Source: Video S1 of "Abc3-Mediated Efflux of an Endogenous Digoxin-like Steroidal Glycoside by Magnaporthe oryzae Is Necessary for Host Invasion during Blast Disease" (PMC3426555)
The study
The authors work on the rice-blast fungus Magnaporthe oryzae and its Abc3 transporter. They purify a compound, called ATS, from the infection structures (appressoria) of a mutant lacking Abc3, and test what it does to yeasts, fungi, host plants and zebrafish, alongside the heart drug digoxin.

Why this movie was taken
It is the solvent control for the zebrafish heart test. Wild-type zebrafish (TU strain) were placed at 0 to 1 hour post fertilization in fish water containing residual solvent (from another chromatography fraction) instead of ATS, kept at 28°C and observed over 3 days. The paper describes the recordings as bright field, made on a Zeiss Axioplan 2 with a CCD camera; the frames are greyscale on a dark background. There is no fluorescent marker, one panel, and no printed clock, scale bar or labels. Methods give streaming at 40 ms per frame, 150 frames over 5.7 s; this file has 100 frames, so its exact timing is unsure. The text cites the movie with measurements at 26 hours post fertilization, but the caption gives no age.

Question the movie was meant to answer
How does the heart beat, and at what rate, in a larva given only residual solvent?

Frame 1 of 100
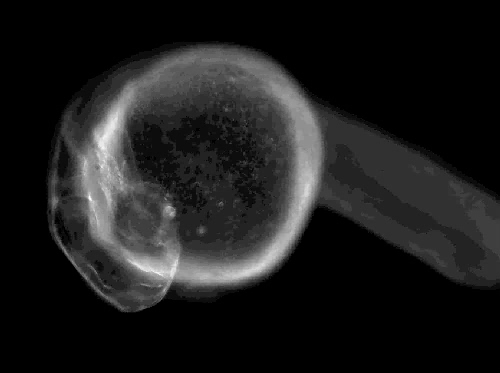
This is a living zebrafish embryo, still drawing on its large round yolk, with the head curled over one side and the trunk and tail extending from the other. The head is translucent and no dark eye pigment is evident, which fits roughly one day of development, though the caption gives no age. At about this stage in zebrafish generally, the heart is a simple tube lying between head and yolk: contractile myocardium outside, endocardium inside, cardiac jelly between. Pacemaker activity at the venous end, over the yolk, sends depolarization toward the arterial end. Calcium entering the muscle cells drives each contraction, so a wave of squeezing pushes blood forward.

Digoxin blocks the Na+/K+-ATPase, raising cell sodium and, through Na+/Ca2+ exchange, calcium, which can alter rhythm and force. ATS is being compared with it, and this embryo, given only residual solvent, supplies the baseline beat.

The embryo is intact, with a smoothly rounded yolk and no obvious gross swelling around the heart region. The heart should lie somewhere in the space where the head meets the yolk, either by the strongly scattering, granular border or beside the round structure that is probably the eye, but no heart wall can be traced. A single frame cannot show whether it is contracting or relaxing; rhythmic displacement would identify it.

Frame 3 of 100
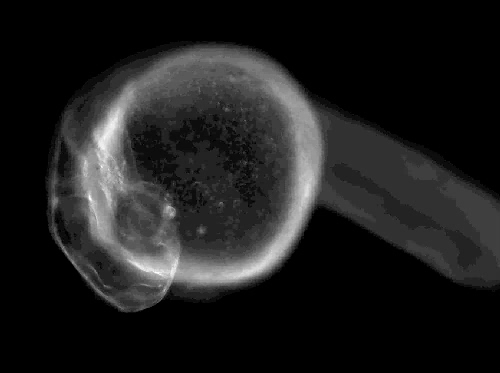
The heart has probably pulled once on the tissue over the yolk, because the bright spot beside the probable eye moves out and back within three frames. The spot is compact at frame 1, stretches along the eye margin at 2 as a few specks appear on the arc of tissue next to it, and is compact again at 3. The head outline, yolk edge and trunk stay in register, so neither whole-body drift nor a twitch of the trunk muscle explains this. The granular strip between head and yolk also looks different, but fine texture is redrawn across the whole embryo over these frames, so that change is probably compression and not a heart wall.

A local displacement beside an unmoving yolk is what a beating tube would produce, because shortening myocardial cells drag the overlying tissue and alter how it scatters light. That remains a guess, and without a traceable wall I cannot call it contraction or relaxation. If the 40 ms spacing holds, these three frames span about 80 ms, only part of the roughly 0.6 s beat expected at 24 hours (106 ± 14 per minute, PMC13262856), so a complete out-and-back movement is surprisingly quick. Repetition at regular intervals would establish a beat.

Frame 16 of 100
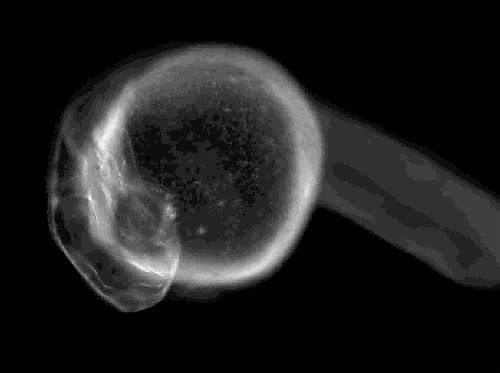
The embryonic heart is probably beating, because the tissue beside the probable eye is pushed out over the yolk and recoils again and again. The bright spot is displaced, often opening into a small ring, at frames 4, 6, 8 and 13, and sits back toward the eye at 5, 10, 12, 14 and 15. In between it can be elongated while specks line the neighbouring arc, as at 7, 9, 11 and 16. The yolk, head outline and trunk stay still, which argues against a body twitch, and the granular strip flickers without following this alternation. The heart tube therefore probably lies beneath the eye-side arc and not along the strip.

Myocardial shortening and elastic recoil would produce such reversible displacement, though I cannot say which state is contraction.

An alternation of about two frames would mean roughly 8 to 12 pulls per second at 40 to 60 ms per frame, several times the rate of about 1.8 per second known at one day (PMC13262856). The frames may be farther apart than that, or the tissue may move more than once per beat.

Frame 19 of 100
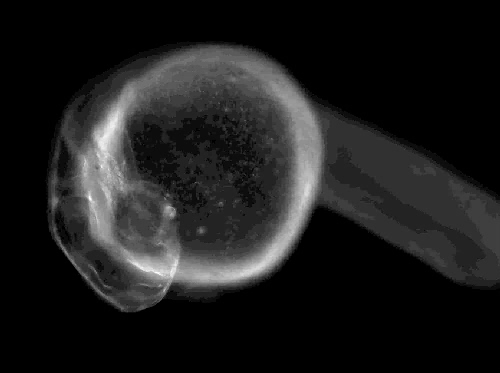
The tissue beside the probable eye keeps being tugged and released, still switching too quickly for one slow heartbeat at the stated frame spacing. The arc along the yolk side of the eye is faint and speckled at frame 16 and a clearer rim beside a rounded spot at 17. It is speckled again at 18 and clear again at 19, while the yolk, head outline and trunk stay still.

At roughly 40 to 60 ms per frame, switching every two frames would mean about 8 to 12 beats per second, several times the typical one-day rate. If the file skips frames, a normal beat sampled sparsely could look like this; focus and compression may add some flicker.

A beating heart remains plausible because the change stays local and reversible, but the rate cannot be taken from this rim until the true frame interval is known. No contracting wall or blood flow is visible.

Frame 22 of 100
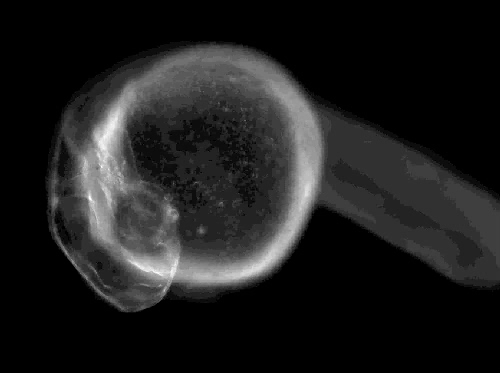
The tissue at the eye-yolk border is still being displaced locally and then recoiling, as expected if a nearby heart tube is pulling on it. The arc beside the probable eye blurs and its compact bright spot becomes elongated and speckled at frame 20, and both nearly regain their earlier form at 21. At 22 the arc stays clear, but the spot opens into a small ring-like shape and sits slightly farther over the yolk, while a nearby yolk granule and the head outline stay put.

This outward shift is hard to explain as brightness flicker alone, and it means frame 22 does not simply repeat the speckled state of 18 and 20. The tissue therefore passes through more than two positions, perhaps different phases of a beat sampled sparsely if frames are missing. Myocardial shortening and recoil remain the likely cause, but no peristaltic wave or blood flow is visible, so contraction phase, rate and rhythm stay unresolved.

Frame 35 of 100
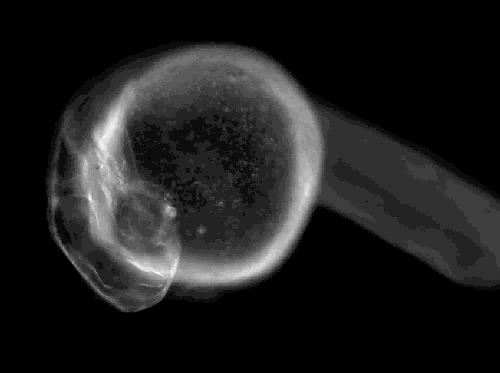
The heart is now probably beating in a steady rhythm, because the tissue beside the probable eye is pushed out and returns at nearly even intervals. The bright spot is out over the yolk, large and ring-like, at frames 22, 24, 31 and 33, with weaker shifts at 26 and 28, and is back toward the eye at 23, 25, 30, 32, 34 and 35. At 29 it is elongated while specks line the arc. The yolk granule, yolk edge and trunk stay still.

The pulls come about every two and a quarter frames, so about four of them fit into nine frames and similar states then come round again, as with the rings at 22 and 24 and at 31 and 33. The nine-frame recurrence is therefore a by-product of sampling and not the length of one beat.

Pacemaker-driven myocardium pulling once per beat would produce this recurrence. At 40 to 57 ms per frame it would mean about 8 to 11 beats per second, implausible at this age, so the frames are probably spaced more widely. Which phase is contraction remains unclear.

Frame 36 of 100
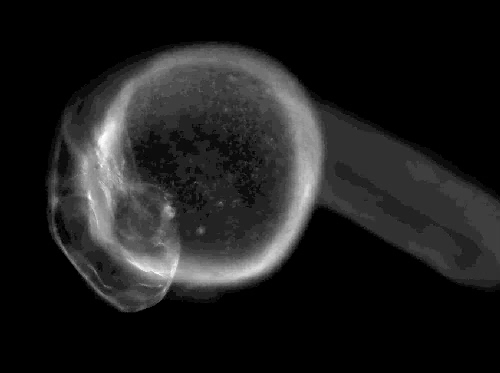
The heart does not visibly pull on the overlying tissue at this step. Beside the probable eye the spot stays back toward the eye, as at 34 and 35, becoming slightly uneven while the arc thins and shows a few specks, and the yolk granule holds its place.

The granular strip changes more strikingly, from fine speckles to streaks with a brighter patch, but the yolk's far shoulder, well away from the heart, is redrawn just as strongly in the same frame. That points to a refresh of the compressed image, so it cannot be read as the heart tube moving along the head-yolk border.

A resting spot at this frame is compatible with a pull every two and a quarter frames, because some frames in a row then fall between pulls. It does not show whether rest corresponds to relaxed or shortened myocardium.

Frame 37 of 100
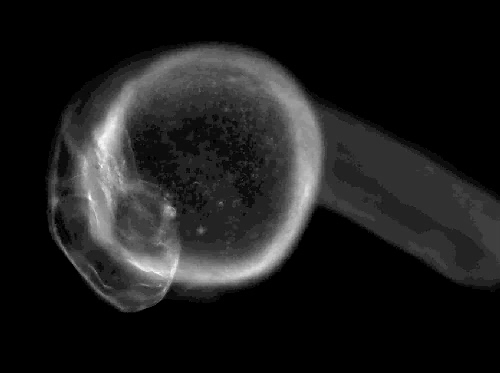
The heart is probably still between pulls, because the spot beside the probable eye stays compact and the arc beside it changes only a little. The head outline, yolk edge and yolk granules hold their places, so the trunk muscles have not jerked the embryo. The granular strip changes from fine streaks to coarser flecks, but texture settles back across the upper yolk at the same time, so this is the image recovering from the refresh at 36 and not heart motion.

A thin line along the strip's yolk-facing side is easier to see now, though a trace was already present at 36. It could be the wall of the heart tube or the membrane between pericardial space and yolk. If it is myocardium, it should move inward and outward in step with the spot; a membrane might be tugged only passively. It shows no clear displacement here, so contraction phase and rate remain unresolved.

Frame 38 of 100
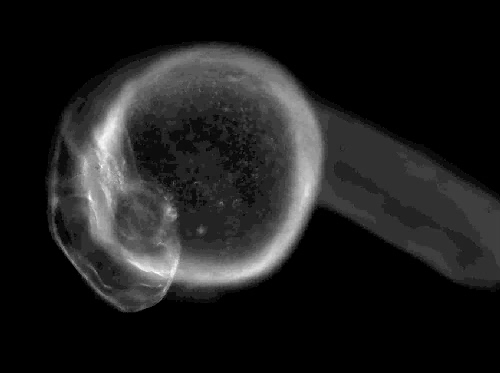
The heart has probably pulled on the overlying tissue again. The spot beside the probable eye, compact at frames 36 and 37, moves out over the yolk within one frame, becoming larger and ring-like with specks trailing along the arc, as it was at 31 and 33. The nearby yolk granule stays in place. The trunk outline also holds while its faint patches are redrawn, which points to compression rather than a muscle twitch.

The local pull after a few frames of rest supports a repeated, pacemaker-driven beat. The granular strip is redrawn too, but it has not followed the spot's alternation, so I give it no weight. The thin line beside the strip shows no clear displacement, which slightly favours a passive membrane over contracting myocardium. Neither contraction nor relaxation can be assigned, and no rate follows without the true frame interval.

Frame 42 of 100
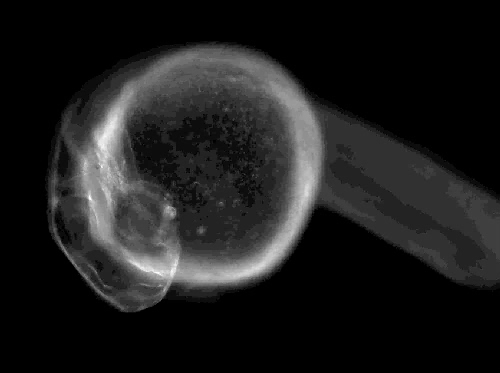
The heart is probably carrying on beating, since the tissue beside the probable eye is released, pulled again and released while the yolk granule and trunk outline stay put. The spot, a ring out over the yolk at frame 38, draws back at 39, is pushed out again at 40, and is compact at 41 and 42. The arc carries a few specks at 41 and is a clear band at 42.

Two pulls two frames apart, followed by two frames of rest, fit an interval slightly longer than two frames, as at 22 to 24 and 31 to 33. At 40 to 57 ms per frame this is too fast for a one-day heart, which again suggests that frames are missing. The line beside the granular strip varies in clarity without clearly moving, still favouring a passive membrane over shortening myocardium. Contraction phase and rate remain unresolved.

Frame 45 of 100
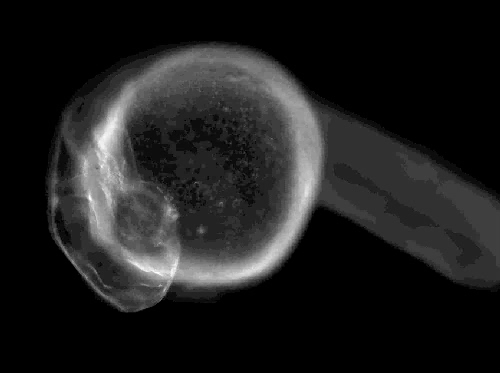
The heart has probably pulled on the overlying tissue again after a short rest. The spot beside the probable eye is slightly elongated with a few specks on a blurred arc at frame 43 and compact with a clear arc at 44. At 45 it lengthens and is pushed out over the yolk, with a line of specks along the thinned arc, as it was at 33 and 38. The yolk granule and head outline hold still, so the pull is local.

Frames 41 to 44 show no strong pull, but if pulls come every two and a quarter frames some fall partly between exposures, so this gap need not be a missed beat. The specks may be hatching-gland cells, which in zebrafish form a single layer over the pericardial surface (PMC5412296) and are packed with granules; if so, they are carried passively by myocardium beneath. That would explain why moving texture is visible but no contracting wall, leaving systole unassigned.

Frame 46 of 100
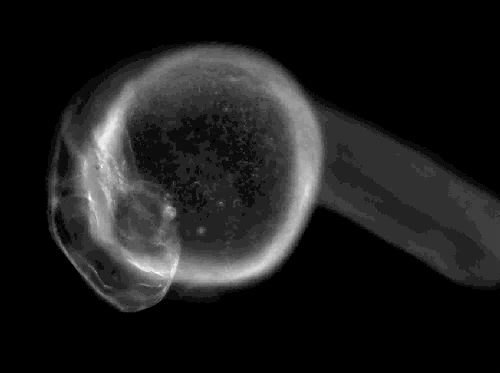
The heart has probably let go of the overlying tissue it displaced a moment ago. The spot beside the probable eye, stretched over the yolk at frame 45, draws back toward the eye at 46 and becomes compact and rounded, and most of the specks along the arc fade. The yolk granules and head outline stay put, so the recoil is local. The shift takes one frame, as at 38 to 39, which suits a brief tug by myocardium, though whether the tug is shortening or filling cannot be told.

Specks that fade this fast are probably leaving focus or scattering light differently, so my suggestion of hatching-gland cells remains a guess. The patches redrawn in the trunk are compression, not muscle activity.

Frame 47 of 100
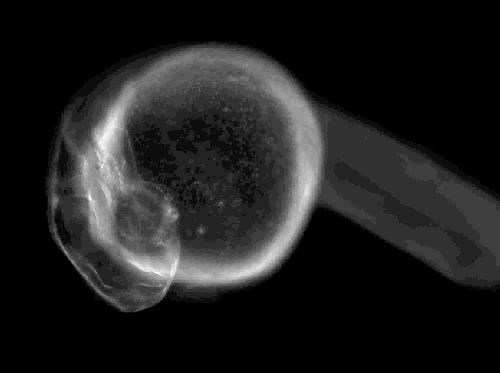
The heart has probably tugged the overlying tissue again only one frame after the recoil at 46. The rounded spot beside the probable eye lengthens and is pushed out over the yolk, and the broad arc becomes a thinner rim with specks, while the yolk granule beside it stays put. The granular strip changes only slightly.

The order displaced, compact, displaced at 45 to 47 resembles 22 to 24, 31 to 33 and 38 to 40. A recurring sequence supports a regular beat better than any single matching shape. The simplest reading is one pull per beat, caught by frames spaced almost half a beat apart, although two brief pulls per beat, as the contraction wave passes different parts of the tube, could give the same alternation. No contracting wall or blood flow is visible, so systole remains unassigned.

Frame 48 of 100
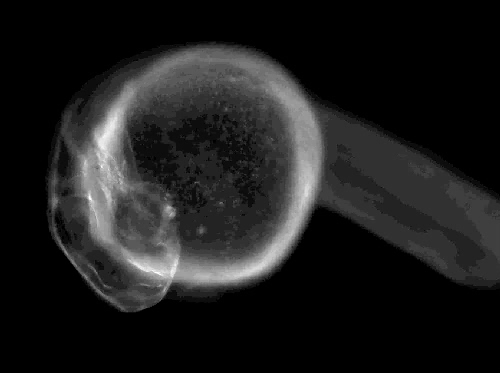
The heart has probably released the overlying tissue again, one frame after the tug at 47. The spot beside the probable eye draws back toward the eye and becomes more compact, and most of the specks along the arc disappear. The neighbouring yolk granule and the head outline hold their places, so the recoil is local. In the granular strip, the flecks are only subtly rearranged, and the thin line beside it does not clearly move, still favouring a membrane over contracting myocardium.

The arc is fainter than in the release at 39, so releases caught by single frames are not identical. The tissue may be sampled at slightly different moments of the recoil, or carried partly out of focus as the heart tube changes shape beneath it, though compression could also soften so faint a rim. Whether this release follows myocardial relaxation or the contraction wave moving on remains unresolved.

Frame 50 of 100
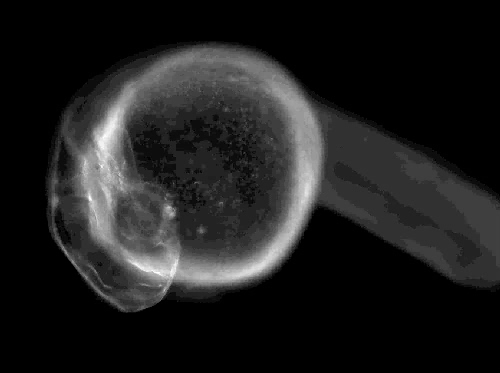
The heart has probably tugged and released the overlying tissue once more. The spot beside the probable eye opens into a looser, ring-like cluster pushed out over the yolk at frame 49 and tightens again at 50, while the yolk granule beside it stays put.

Displaced and compact states now alternate through frames 45 to 50, as they did at 38 to 40 and 4 to 8. The pulls therefore come a little over two frames apart, about four in every nine frames. At 40 to 57 ms per frame this would be roughly 8 to 11 pulls per second, implausibly fast for a one-day heart, but a normal beat would look like this if the frames were roughly a quarter of a second apart. Local, repeated motion fits myocardial contraction and recoil, but without true timing or a visible wall, neither rate nor systole can be assigned.

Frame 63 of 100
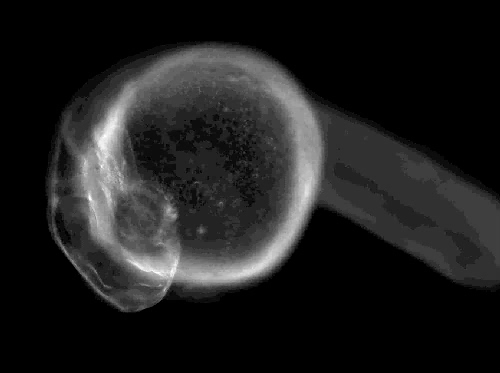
The heart is probably keeping a regular rhythm, because short runs of pulls and short rests beside the probable eye come round again. The spot stays compact from frame 50 to 53, is pushed out over the yolk with specks along the arc at 54, 56 and 58, returning at 55 and 57, then stays compact from 59 to 62 and is pushed out again at 63. The neighbouring yolk granule and the trunk outline stay put.

Runs of alternation broken by a few quiet frames are what a steady beat gives when sampled slightly more than twice per cycle: some pulls coincide with frames and others fall between them. The same nine-frame recurrence, 45 to 54 to 63, follows because four pulls take almost exactly nine frames. Pacemaker-driven myocardium pulling once per beat therefore explains both the bursts and the rests, and argues against irregular tugging or flicker. The rate still depends on the true frame timing, and with no wall or blood flow visible, systole remains unassigned.

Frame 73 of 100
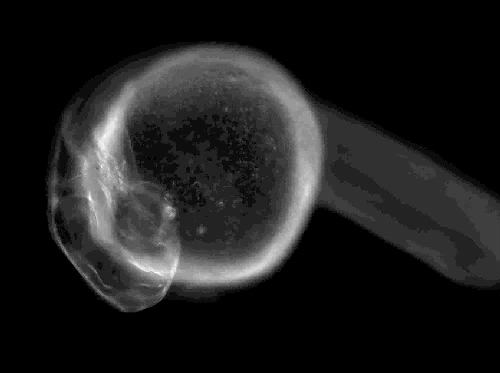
The heart probably keeps beating through this interval, as the tissue beside the probable eye is displaced and recoils again without an obvious pause or weakening. The spot is out over the yolk with specks along the arc at frames 65, 67, 70 and 72, and compact beside a clearer arc at 64, 66, 68, 69, 71 and 73, while the nearby yolk granule and trunk outline stay put.

The pulls come two or three frames apart, as expected if each cycle lasts a little over two and a quarter frames. Four cycles then take slightly more than nine frames, so states nine frames apart drift slowly out of step: 61 was at rest, but 70 catches a pull. The mismatch therefore does not require a change in the beat. Continued local recoil suits myocardium working in this solvent-treated embryo, but neither systole nor a rate can be assigned.

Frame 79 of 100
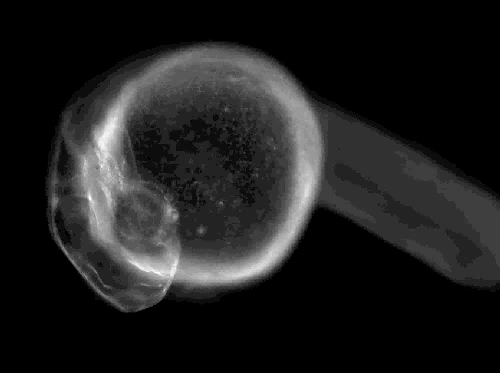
The heart probably continues its steady beat, although the tissue beside the probable eye looks quiet for several frames. The spot is pushed out over the yolk at frame 74, with a few specks along the arc, stays fairly compact from 75 to 78, and at 79 is again pushed out and lengthened, with specks along the thinned arc. The neighbouring yolk granules and the head outline stay put.

Quiet runs of the same length came at 50 to 53 and 59 to 62. With a cycle of about two and a quarter frames, a pull near 76 would fall largely between exposures, so the quiet run is more likely a sampling gap than a pause of the pacemaker or one unusually strong pull at its end. It also shows that the tissue spends more of each cycle at rest than displaced. The line beside the granular strip still does not clearly move, and neither systole nor rate can be assigned.

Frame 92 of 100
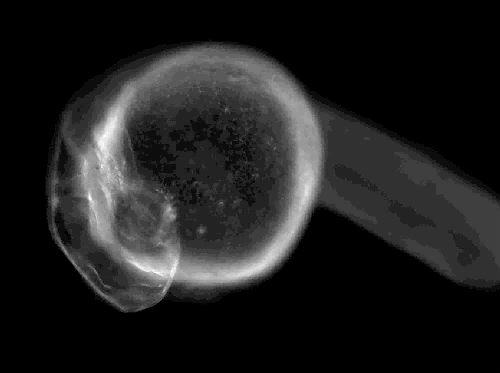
The heart probably goes on beating through this interval, pulling repeatedly on the tissue beside the probable eye. The spot is back toward the eye at frame 80, pushed out over the yolk as a ring at 81 and again at 83, back at 82, and compact from 84 to 87. It is then displaced, with specks along the arc, at 88, 90 and 92, and compact between at 89 and 91, while the yolk granule below it and the head outline stay put.

The pulls at 79, 81 and 83, the quiet run, and the pulls at 88, 90 and 92 repeat the pattern of bursts and rests seen from 54 onward, as a steady beat sampled slightly more than twice per cycle should. Brief myocardial shortening or filling, followed by recoil within a frame, could produce each pull. The motion shows no obvious arrest in this solvent-treated embryo, but systole and rate remain unassigned.

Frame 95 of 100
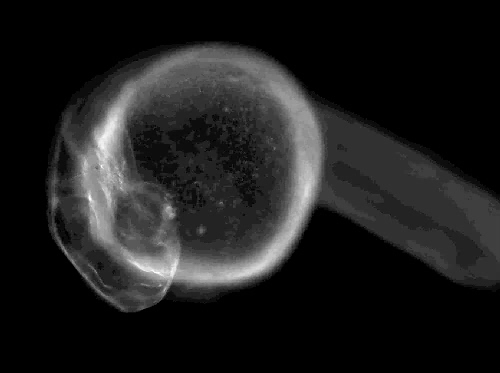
The heart has probably released the overlying tissue and is between visible pulls. The spot beside the probable eye, drawn out with specks at frame 92, gathers within one frame and stays compact from 93 to 95, forming a small, distinct ring at 94, while the arc becomes a clearer band and its specks fade. The yolk granule beside it and the head outline stay put.

This small ring stays close to the eye, unlike the larger rings pushed out over the yolk at 81 or 83, so it is not another full pull; it may be the edge of one, caught as it begins or ends. Three quiet frames after pulls at 88, 90 and 92 fit the earlier bursts and rests, so this rest is more likely a sampling gap than an arrest. The line beside the granular strip again does not clearly move. Systole and rate remain unassigned.

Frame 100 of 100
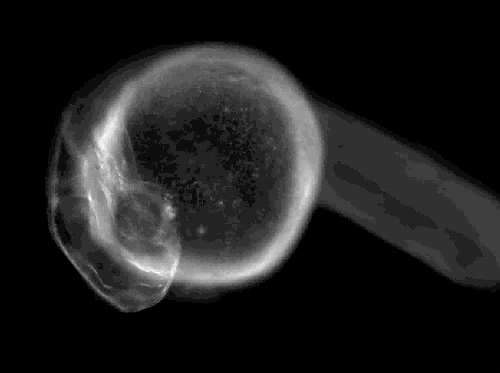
The heart probably keeps pulling on and releasing the tissue beside the probable eye through the last frames, with no sign of arrest. The spot is compact at frames 95 and 96, lengthens with specks along the arc at 97 and again at 99, and is rounder beside a clearer, band-like arc at 98 and 100. The nearby yolk granule and head outline stay put.

This alternation resumes after the short rest at 93 to 96, as after the earlier rests. Throughout, the pulls have come about four to every nine frames. If each pull is a beat, the rate known at one day, about 106 per minute (PMC13262856), would need frames roughly a quarter to a third of a second apart, rather than 40 to 57 ms, so the file probably skips frames.

The solvent-treated embryo thus shows persistent, regular motion that suggests pacemaker-driven myocardium, but no visible wall, assignable systole or reliable rate.

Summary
In a zebrafish embryo of about one day, pacemaker cells at the venous end of a simple heart tube normally trigger calcium-driven myocardial contraction, and the wave pushes blood forward. Here the tube itself is never traced, so the heart is inferred from tissue it moves. From frame 1 to 100 a bright spot and arc beside the probable eye are pushed out over the yolk, by less than a hundredth of the yolk's width, and recoil, while yolk granules, head outline and trunk stay still. Pulls show clearly at 22 and 24, 45, 47 and 49, 54, 56 and 58, and 97 and 99. Quiet runs, such as 50 to 53 and 75 to 78, are pulls falling between exposures. All fit one steady rhythm, repeating every 2.27 frames as sampled, with the tissue displaced for a third or more of each cycle; about nine frames in ten lie within a fifth of a cycle of it. The motion neither stops nor clearly weakens. The granular strip does not share the rhythm: its changes are compression. The thin line beside the strip, probably a membrane, does not visibly move.

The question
The movie answers this partly. The heart of the embryo given residual solvent is very probably beating, and regularly, as the alternation at 45 to 50 and the recurring bursts at 54 to 58, 79 to 83 and 88 to 92 show. It does not show how the heart beats: no wall, peristaltic wave, chamber order or blood flow can be followed, and sampling this sparse leaves even the order of phases within a beat ambiguous, so systole cannot be assigned. It gives no rate in beats per minute. At 40 to 57 ms per frame the rhythm would be about 8 to 11 beats per second, or more, implausible beside about 106 per minute reported at 24 hours (PMC13262856). That rate would fit frames about 0.25 to 0.32 s apart, making the recording roughly 25 to 32 s long and about 44 to 56 beats.

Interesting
1. The tissue is pulled about four times in nine frames, and a nine-frame recurrence follows from that alone. I am confident that nine frames is not one beat, since no slower rhythm accompanies the pulls. The companion movie of an ATS-treated embryo pulses about every 3.6 frames, so its heart could be slower, but only if both files share a frame interval and neither beat is undersampled. Time-stamped recording at 100 frames per second or more would decide.

2. Specks beside the probable eye appear and fade as the tissue moves. They may be hatching-gland cells, which in zebrafish cover the pericardial surface (PMC5412296), carried passively by the heart. I am unsure, since focus changes could produce the same effect. A hatching-gland marker imaged with labelled myocardium would test this, as would stopping the heart reversibly.

3. The trunk shows no twitch, although one-day embryos can coil spontaneously. The stillness is fairly clear, but its cause is not: the recording is short, and anaesthetic or mounting could suppress movement. Minutes-long recordings of unrestrained embryos, with untreated and solvent groups, would show whether motor activity differs.

